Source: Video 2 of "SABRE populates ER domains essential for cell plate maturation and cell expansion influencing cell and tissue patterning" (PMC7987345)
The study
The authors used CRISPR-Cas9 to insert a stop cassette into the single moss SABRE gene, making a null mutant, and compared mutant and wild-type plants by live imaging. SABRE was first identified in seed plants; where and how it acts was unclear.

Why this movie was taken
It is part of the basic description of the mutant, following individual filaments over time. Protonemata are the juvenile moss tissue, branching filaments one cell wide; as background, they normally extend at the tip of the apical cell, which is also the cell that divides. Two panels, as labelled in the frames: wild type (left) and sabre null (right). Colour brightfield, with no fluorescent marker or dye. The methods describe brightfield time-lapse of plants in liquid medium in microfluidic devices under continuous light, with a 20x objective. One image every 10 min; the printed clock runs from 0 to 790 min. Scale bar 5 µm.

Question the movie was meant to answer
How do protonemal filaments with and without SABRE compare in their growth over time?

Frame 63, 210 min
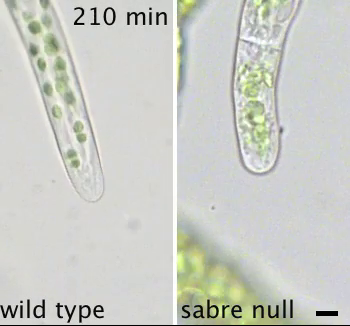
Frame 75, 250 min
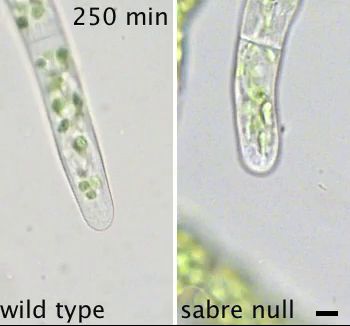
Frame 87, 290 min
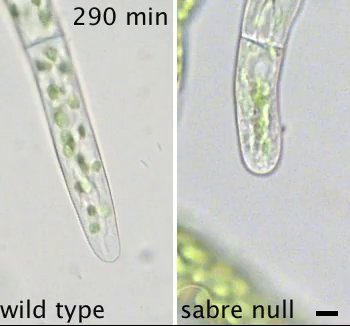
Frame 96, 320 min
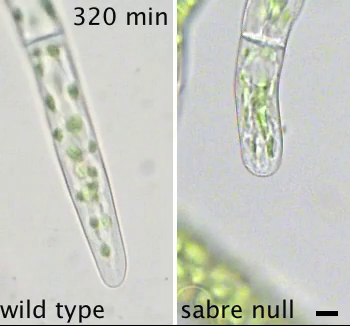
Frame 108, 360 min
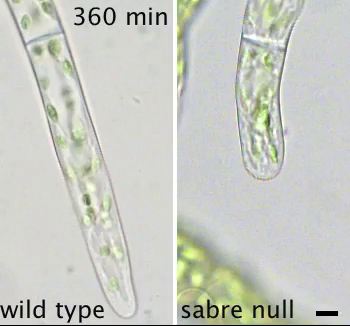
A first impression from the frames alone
After one division the mutant tip nearly stops for hours, then restarts as a gradual ramp. Seen: the tip keeps most of its pace through mitosis and nearly stops within about 20 min of the wall becoming visible at 160 min. It creeps until about 510-540 min, then speeds up a little in almost every interval to 790 min, ending faster than before division. The wild-type cell lost only part of its speed around its wall and recovered within tens of minutes. Inference: division seems to hand over to a slowly rebuilt growth capacity, such as secretory membrane, lipid supply, wall loosening or turgor, rather than to an on/off switch. Other work places SABRE in a family of bridge-like lipid transfer proteins, so slow membrane resupply after making a cell plate is a plausible guess. One cell per genotype.

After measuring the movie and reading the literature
Mutant moss tip stalls after dividing, then speeds up
In this one sabre-mutant moss cell the growing tip nearly stopped for about five hours after division and then sped up unevenly, but only 1 of 5 other mutant cells stalled for hours from the time of division, and the paper already reports such long pauses.

Moss filaments lengthen at the tip of their last cell, which also divides. The first reader proposed that in a sabre null, division is followed by hours of near-arrest and then a gradual ramp, as if growth capacity were slowly rebuilt.

The deciding test, many tip tracks aligned to wall formation, cannot be run on these example movies, and the cells available speak mostly against a general rule: 1 of 5 other nulls shows a multi-hour slowdown from division, and 0 of 5 a ramp over hours.

In the main cell the behaviour is real. The dome moves at about 3.0-3.3 um/h to 160 min, through mitosis, with the wall first visible at 160 min. It drops to 1.2 um/h over the next 40 min and averages 0.23 um/h, 7% of the earlier speed, from 230 to 510 min. It then climbs to about 5-7 um/h. A ramp starting near 505 min fits better than a single step, but the climb is uneven, dipping at 540-600 min. Drift and focus changes are a few pixels. The wild-type cell loses roughly a third to a half of its speed for about 40-50 min around its own wall and recovers; the Video 8 control may slow for about an hour.

In Video 11 both nulls pause at the wall but are growing again within about 30-60 min, faster than before, from a narrow new dome. In Video 10, null 2 slows sharply as its plate forms and keeps about 17% of its pace for some six hours. Null 1 is slow just after its wall, then grows for about 80 min as fast as null 2 did before division, and then slows for six hours with no further division. Video 8's null pauses for about 30 min and resumes more slowly. Three of the five also have slow spells away from any wall.

The best account is that an ordinary cytokinetic slowdown merges, in some nulls, with the intermittent long pauses the authors report. The cause is untested. SABRE's family membership makes lipid supply thinkable, while normal delivery of a membrane marker argues against a general shortage. Return of the nucleus towards the tip is not required, since Video 11 cells restart while it is still moving basally.

The source paper covers the core: its text says this cell was not growing for a large portion of the acquisition, and Fig. 2B draws this movie's tip line flat from 190 to 490 min. What is added is the alignment to the wall, the ramp and the final speed, from one cell.

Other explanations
1. Division triggers a specific long stall through the slow, faulty cell plate or a depleted secretory/membrane supply (about 20%). FOR: onset at the wall in 2 of 6 nulls (main, Video 10 null 2); delayed phragmoplast loss and callose in the paper. AGAINST: recovery within an hour in both Video 11 nulls; Video 10 null 1 regrew, then slowed. The paper finds delivery of a plasma-membrane marker normal in the null.
2. Lipid-transfer shortage (about 5%, part of 1; untested). FOR: SABRE is in the Hobbit family of bridge-like lipid transfer proteins (PMC7613979). AGAINST: no lipid or exocytosis marker here; timing cannot separate it from wall loosening, turgor or polarity.
3. Nucleus held basally, growth resuming with its apical migration (about 10%). FOR: the presumed nucleus, a clear round body, lies near the wall during the stall and farther away as growth returns (by eye, not tracked); the paper measures exaggerated basal position (Fig. 6D). AGAINST: in Video 11 growth resumes at 450-500 min while the nucleus is still moving basally, so apical return is not required.
4. Culture stress or neighbouring tissue (about 5%). AGAINST: the main cell recovers in the same field. Light stress is a concern mainly for the confocal Video 10 nulls; not testable, as that control's tip is out of view.
5. Drift or focus artefact for the main speed changes (under 2%): excluded by size.

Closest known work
Nearest, opened: PMC7987345 (source): same movie and same pause. Left as new: alignment to the wall, the ramp and the final speed, in one cell. PMC7613979 (opened): places plant SABRE, KIP and APT1 in the Hobbit family of bridge-like lipid transfer proteins; nothing read there about growth timing. Xu and Dooner 2006 (KIP) and Chang et al. 2020 (COPII) are known only as cited in the source: pauses and polarized-growth defects. PMC11839039 (abstract only): BLTP2 at ER-plasma membrane contacts. PMC12619088 (abstract only): moss sphingolipid mutants with division effects. Searches for moss tip growth through the division cycle gave no direct report of a division-linked stall; open-access titles and abstracts only.

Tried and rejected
Drift, focus change and skipped or spliced frames as the cause of the speed changes. A single abrupt restart (worse fit). Wild type as stall-free: it slows too, and the Video 8 control advances little from about 130 min to the end at 190 min, near its wall, though single-plane detection is noisy; so a wild-type slowdown can last about an hour. Controls of Videos 10 and 11 after division: tips leave or fade out of view, not usable. First tracks of Video 11 null 1 failed and were redone; its apparent stop after 690 min is near the edge of the view and not used. Bar length of Video 11 was not cleanly read, so rates are in px/h. Video 5 (failed division) and Video 14 (plate only) cannot test recovery. Nuclear position in the main movie was not measured frame by frame.

